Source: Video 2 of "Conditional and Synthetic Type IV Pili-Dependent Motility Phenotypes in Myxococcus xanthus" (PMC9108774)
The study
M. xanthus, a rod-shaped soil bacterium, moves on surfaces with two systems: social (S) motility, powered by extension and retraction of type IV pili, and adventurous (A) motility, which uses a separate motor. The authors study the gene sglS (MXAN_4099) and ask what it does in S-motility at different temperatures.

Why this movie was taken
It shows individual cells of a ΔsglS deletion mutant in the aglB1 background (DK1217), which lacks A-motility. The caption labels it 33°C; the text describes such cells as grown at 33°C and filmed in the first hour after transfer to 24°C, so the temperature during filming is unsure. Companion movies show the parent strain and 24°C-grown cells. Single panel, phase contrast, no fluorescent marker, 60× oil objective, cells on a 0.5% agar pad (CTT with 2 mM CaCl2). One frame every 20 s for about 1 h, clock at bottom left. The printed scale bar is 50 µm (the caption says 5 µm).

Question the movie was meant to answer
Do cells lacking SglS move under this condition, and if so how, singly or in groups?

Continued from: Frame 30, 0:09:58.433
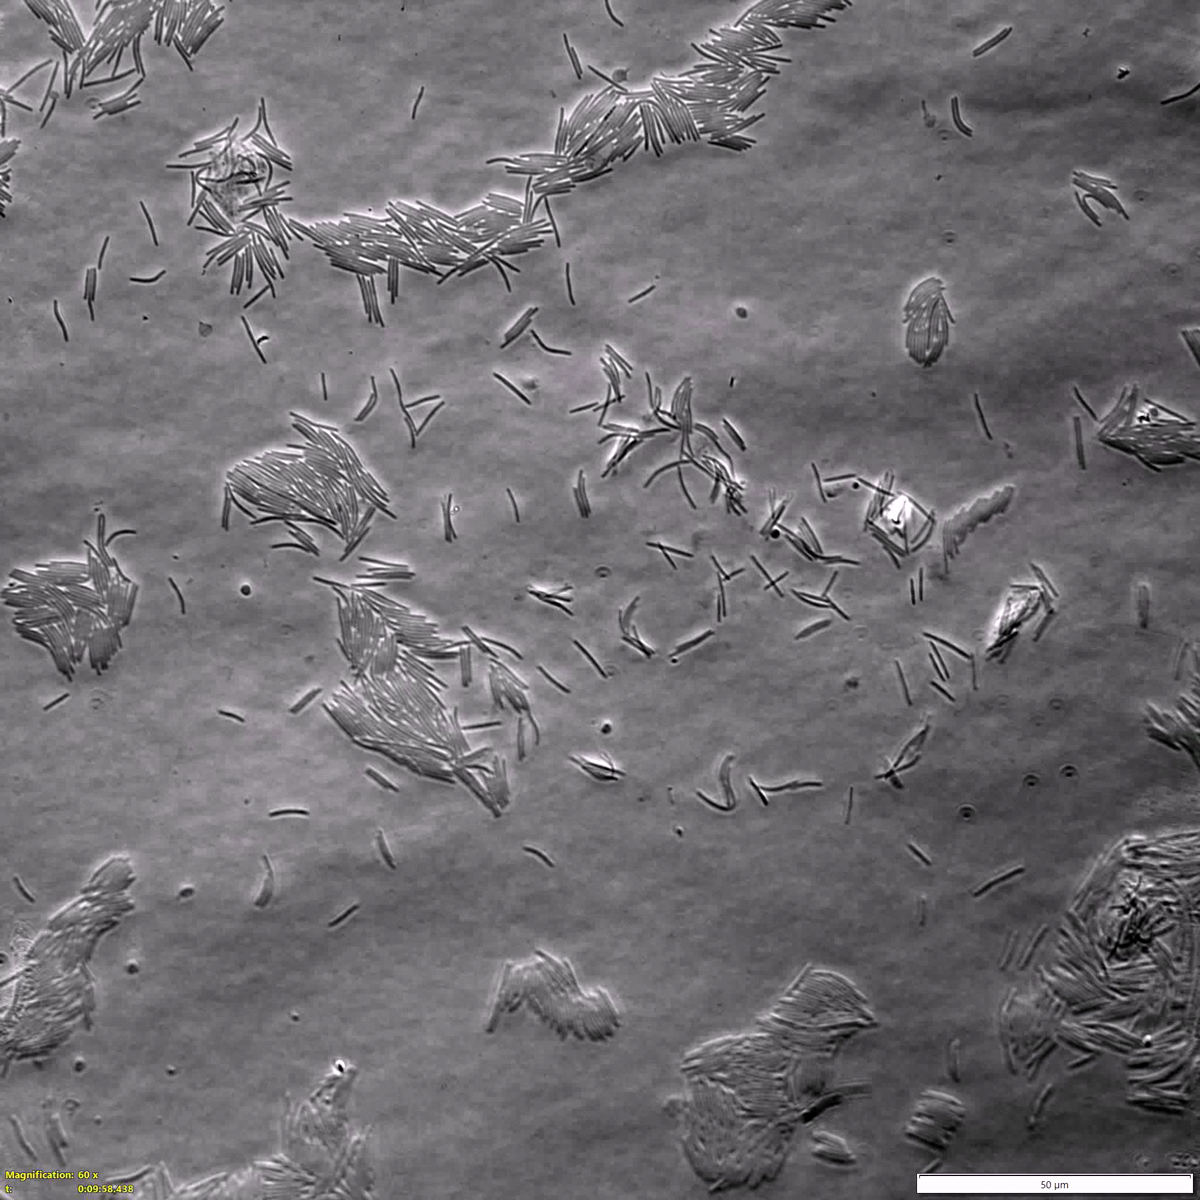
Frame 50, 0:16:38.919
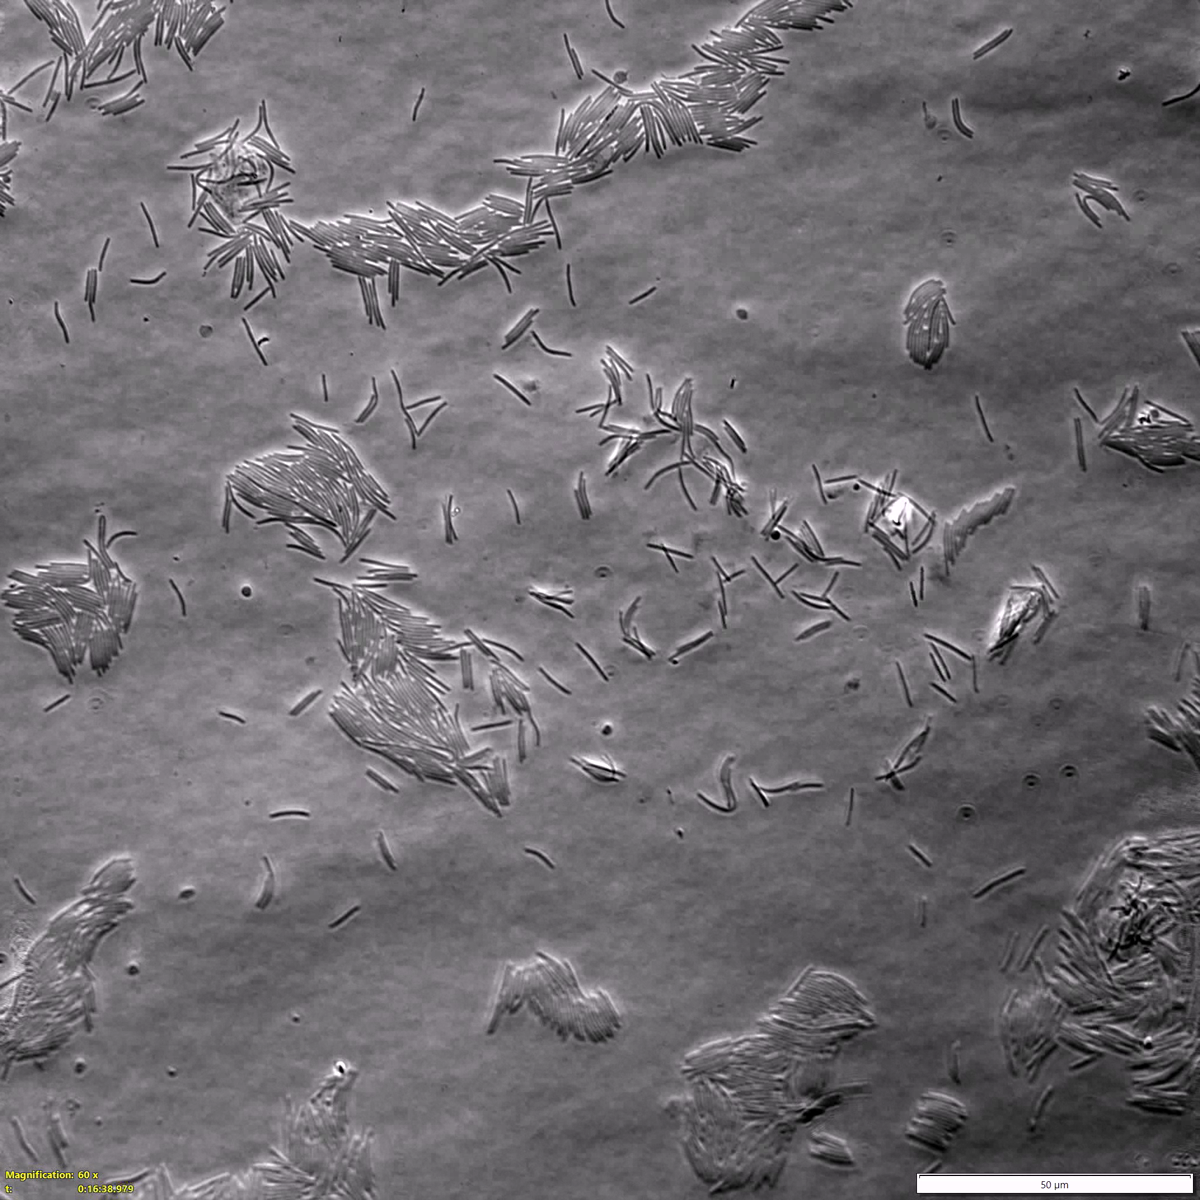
Almost all ΔsglS cells still make no headway, so by nearly 17 minutes neither isolation nor contact has produced net pilus-driven travel. The long band, the oval group and most lone rods keep their places and neighbours apart from a slight common drift. A rod lying free beside one raft has slid about a micrometre along its axis, and a short rod lying against a neighbour near the crossed pair has slipped about as far.

The crossed pair is again the exception. Its short rod completes its return by about 0:11, holds the X for little more than a minute, then moves out again by about 3 µm in steps over the next three minutes and rests as a T. Repeating the same stroke along the same axis, now with the dark band tens of micrometres away, makes the passing band a poorer explanation and favours weak pulling between touching cells. A loosely held rod sliding as the liquid film changes is not excluded, and nothing here shows a pilus.

A brief settling pause now explains the general stillness poorly, although slow recovery after the temperature change is not excluded. If a motor acts at all, it moves single cells by a few micrometres without carrying them away.

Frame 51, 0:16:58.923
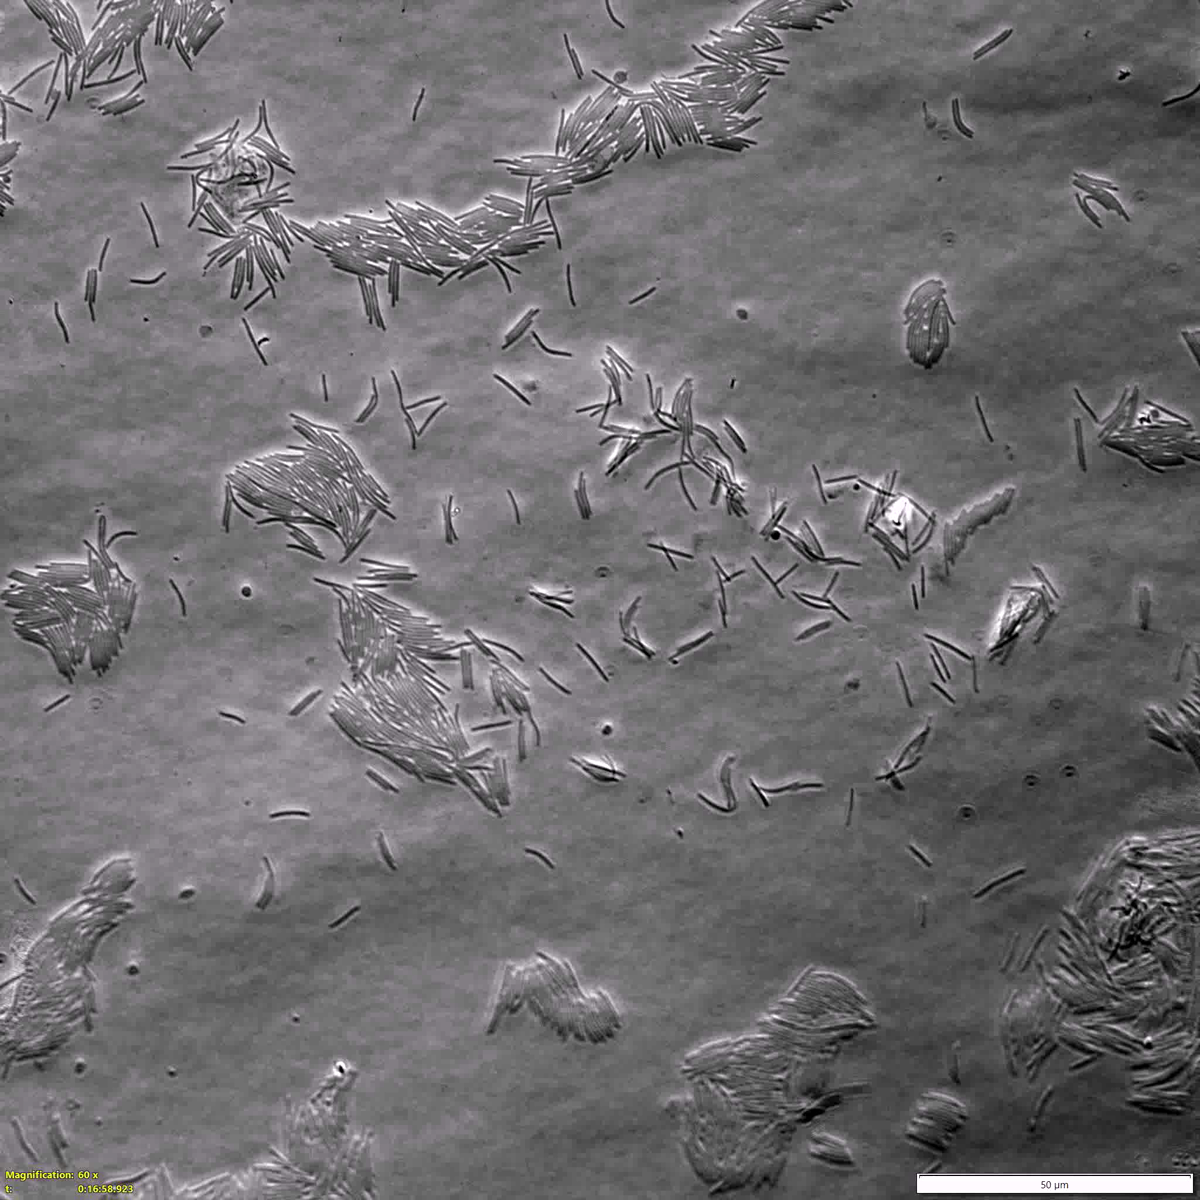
The ΔsglS cells show no displacement over these 20 seconds. Lone rods, rafts and the small crossed groups keep their positions, angles and neighbours, and the crossed pair that slipped earlier shows no clear new shift. Only the background shading varies, and the rods do not follow it.

At typical S-motility speeds reported elsewhere, a cell pulling steadily could cover a micrometre or more in this time, so none here appears to be under sustained, productive pilus traction. An interval this short could still miss a pause or a sub-micrometre tug, so it adds little to the long stillness already seen. It also does not help decide whether the cells lack pili, fail to retract them or are not triggered to do so, or whether the earlier slips came from a motor or the liquid film.

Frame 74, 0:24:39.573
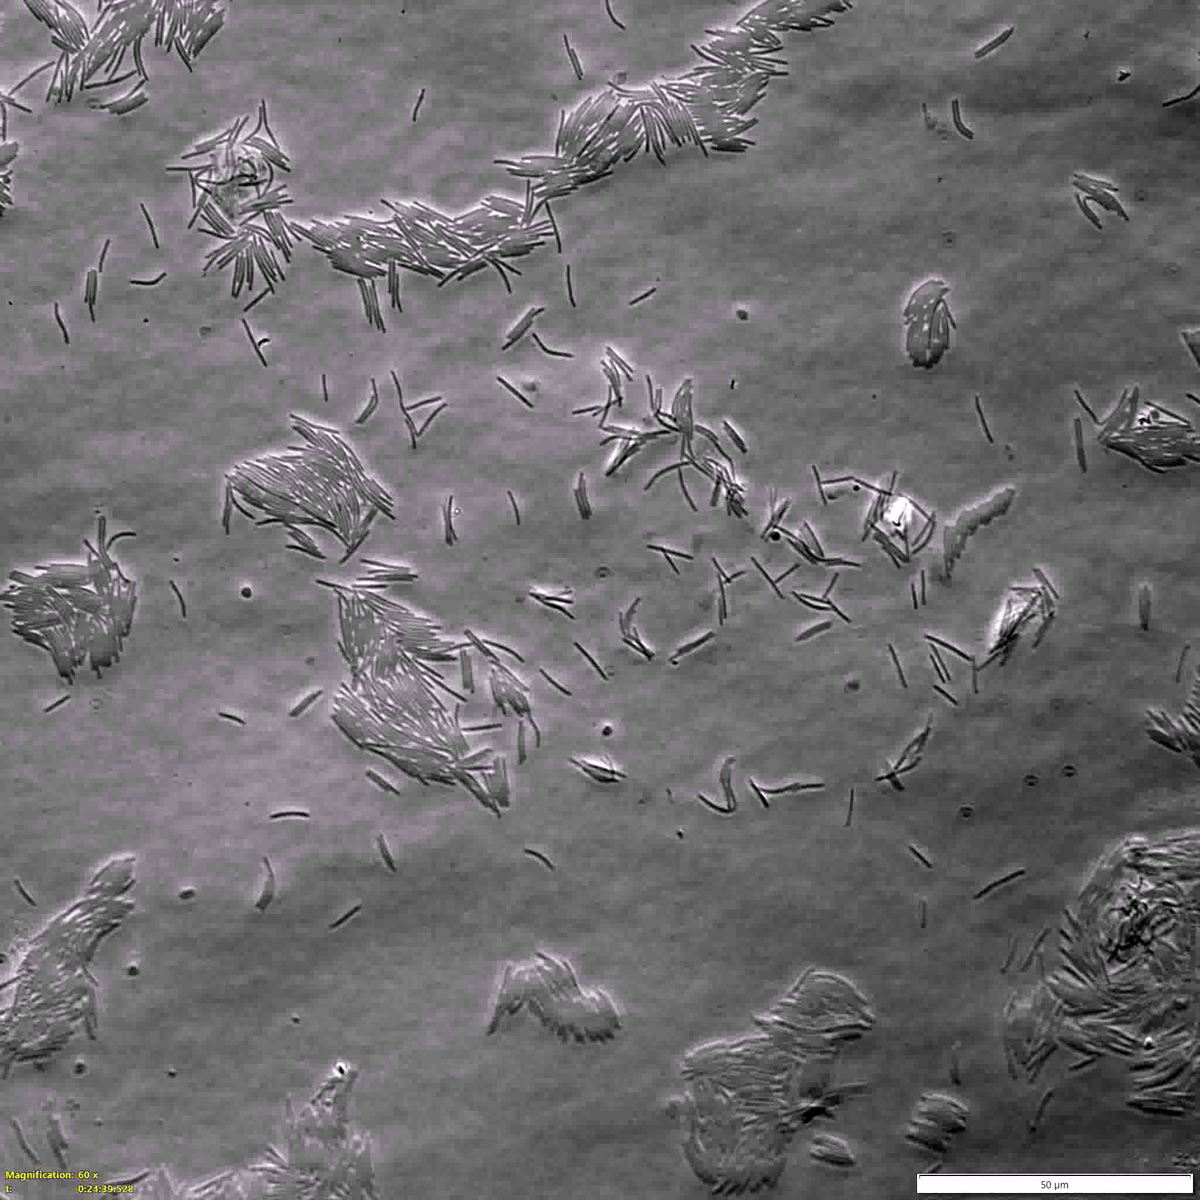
A few ΔsglS cells now make short moves, though almost none of the population travels. The clearest is a lone rod beside a small group of rods in the scattered zone. It slides about 4 µm along its long axis between about 0:19 and 0:23, nearly half of that in a single 20 s step, while rods just beside it stay put. Both ends move together, so growth does not explain it. A rod at the edge of the nearby phase-bright heap extends until it touches the same small group. At two rafts, cells also slide lengthwise: one trailing rod is drawn about 3 µm in against the loose raft cut off by the field's edge, and another pushes about 4 µm out from the flank of a large raft.

Movement along the cell axis, in a burst of several micrometres per minute followed by rest, is what pulling by pili at a pole would produce. The lone rod touches no cell, but pili several micrometres long could perhaps reach neighbours or agar. Local film flow could still carry a loose rod, although it should move its neighbours too. A complete loss of pulling is therefore less likely, but sustained S-motility remains absent: the crossed pair is still, and the long band and oval group keep their outlines.

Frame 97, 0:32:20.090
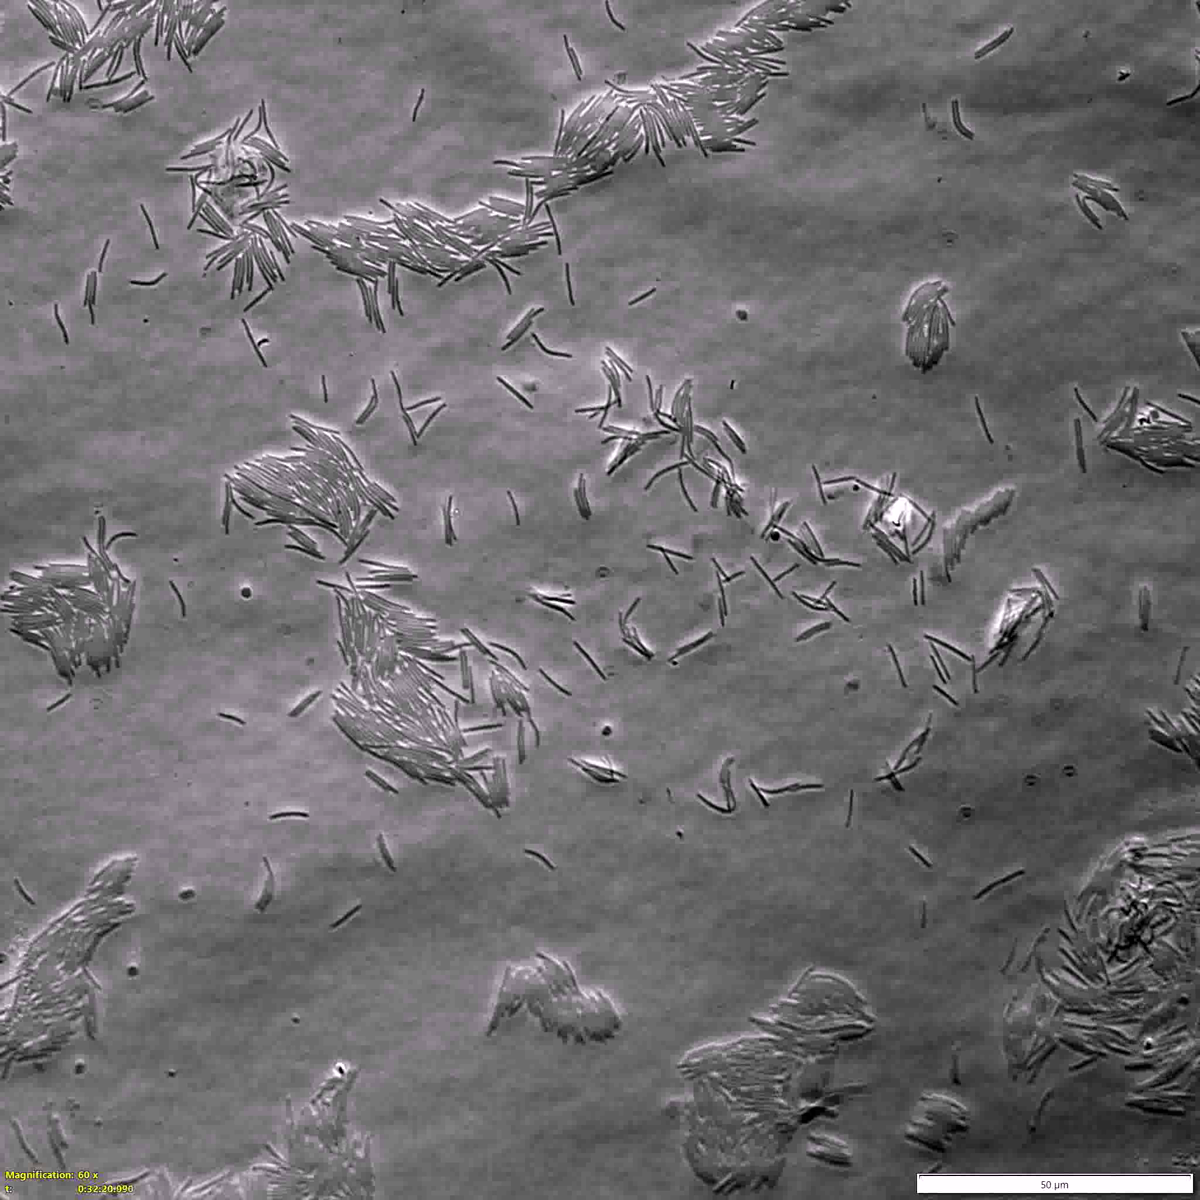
The isolated ΔsglS cells have largely fallen still again, but a few rods at raft margins keep sliding, so movement now comes mainly from cells in contact. On the flank of one large raft, a rod pushes a further 2–3 µm outward and then draws back about 2 µm, while a neighbouring rod slides out of its stack to meet it. At the raft's tip, another rod emerges by about 2 µm into the gap that separates it from the next raft. The lone rod that had shifted earlier neither continues nor turns back, the crossed pairs keep their angles, and the long band and the oval group keep their general outlines.

A rod that advances and then withdraws along the same line is hard to explain by one-way relaxation or growth, and fits weak pilus pulling that reverses; shifting of the liquid film within the raft remains possible. Contact may therefore permit some pulling that isolated cells do not show in this interval, but after more than 32 minutes it still moves single rods by only a few micrometres. No raft migrates and no sustained S-motility appears, and the defect could lie in pilus assembly, retraction or triggering.

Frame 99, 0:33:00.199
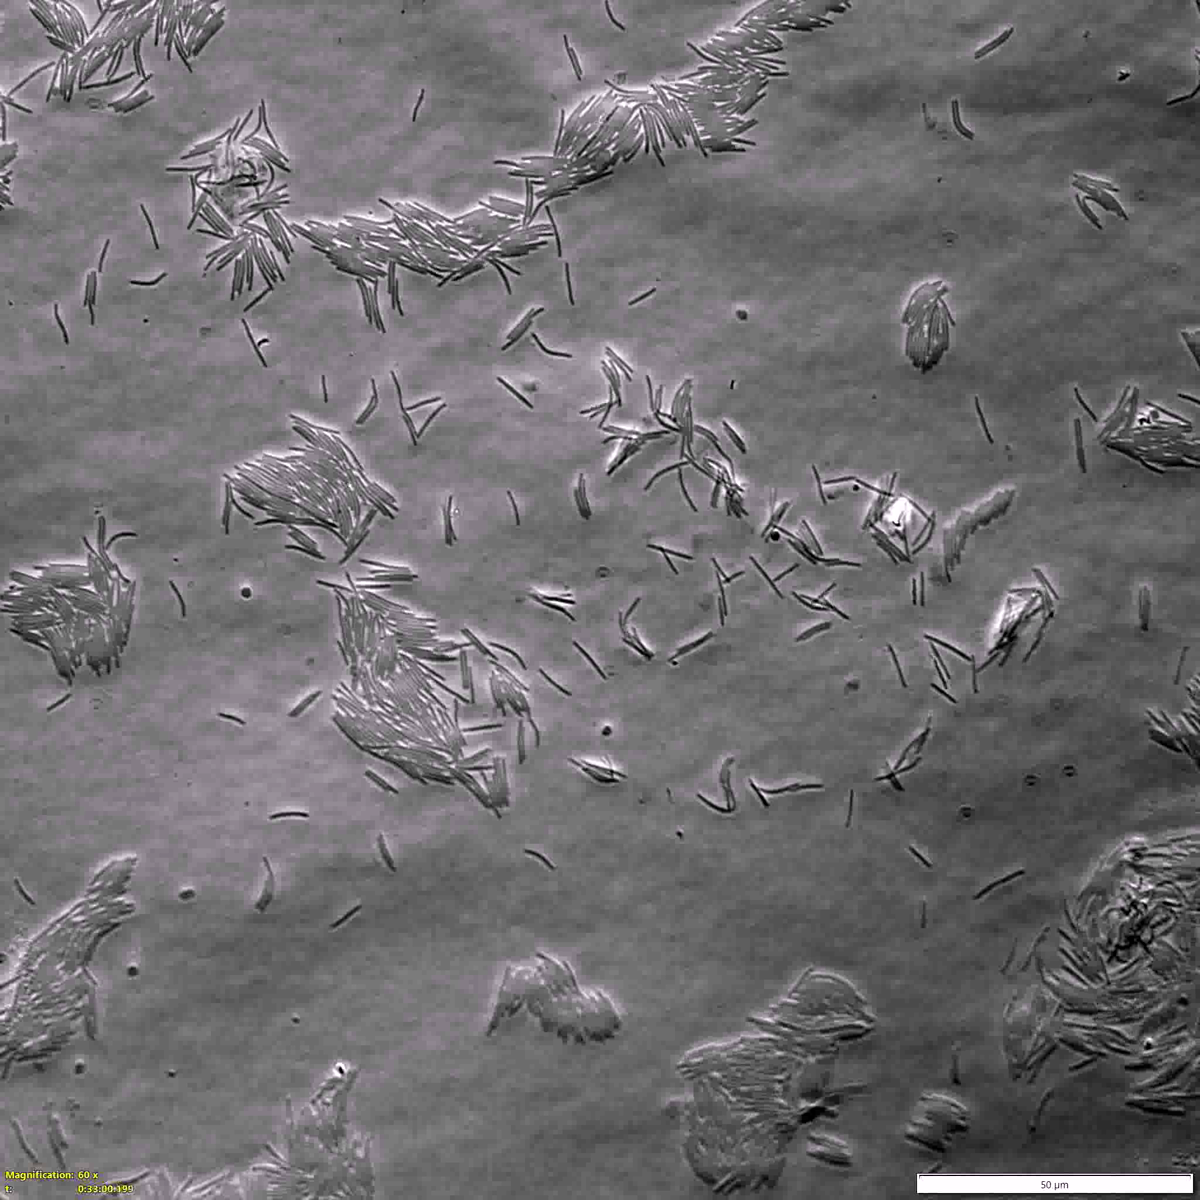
Almost all the ΔsglS cells stay still over these 40 seconds, and the long band, the oval group and the heaped rafts keep their outlines and neighbours. The crossed pairs and the loose cluster of overlapping rods in the scattered zone hold their angles.

The exception is in the small group beside the phase-bright heap, next to the lone rod that slid earlier. Two rods there have lain side by side since the start, and the shorter one now slides about a micrometre along its own axis, past its partner and toward a third rod lying just beyond its tip. The partner does not move.

An axial slide at more than a micrometre per minute, aimed at a neighbour within pilus reach, fits a pilus that has caught that neighbour and is retracting. Drag by the liquid film is less natural because the parallel partner stays put, although capillary attraction between the two tips could contribute. If pili are responsible, they are again moving one cell near others without recruiting its neighbours, and the stillness elsewhere does not show whether pili are absent, fail to retract or are not triggered.

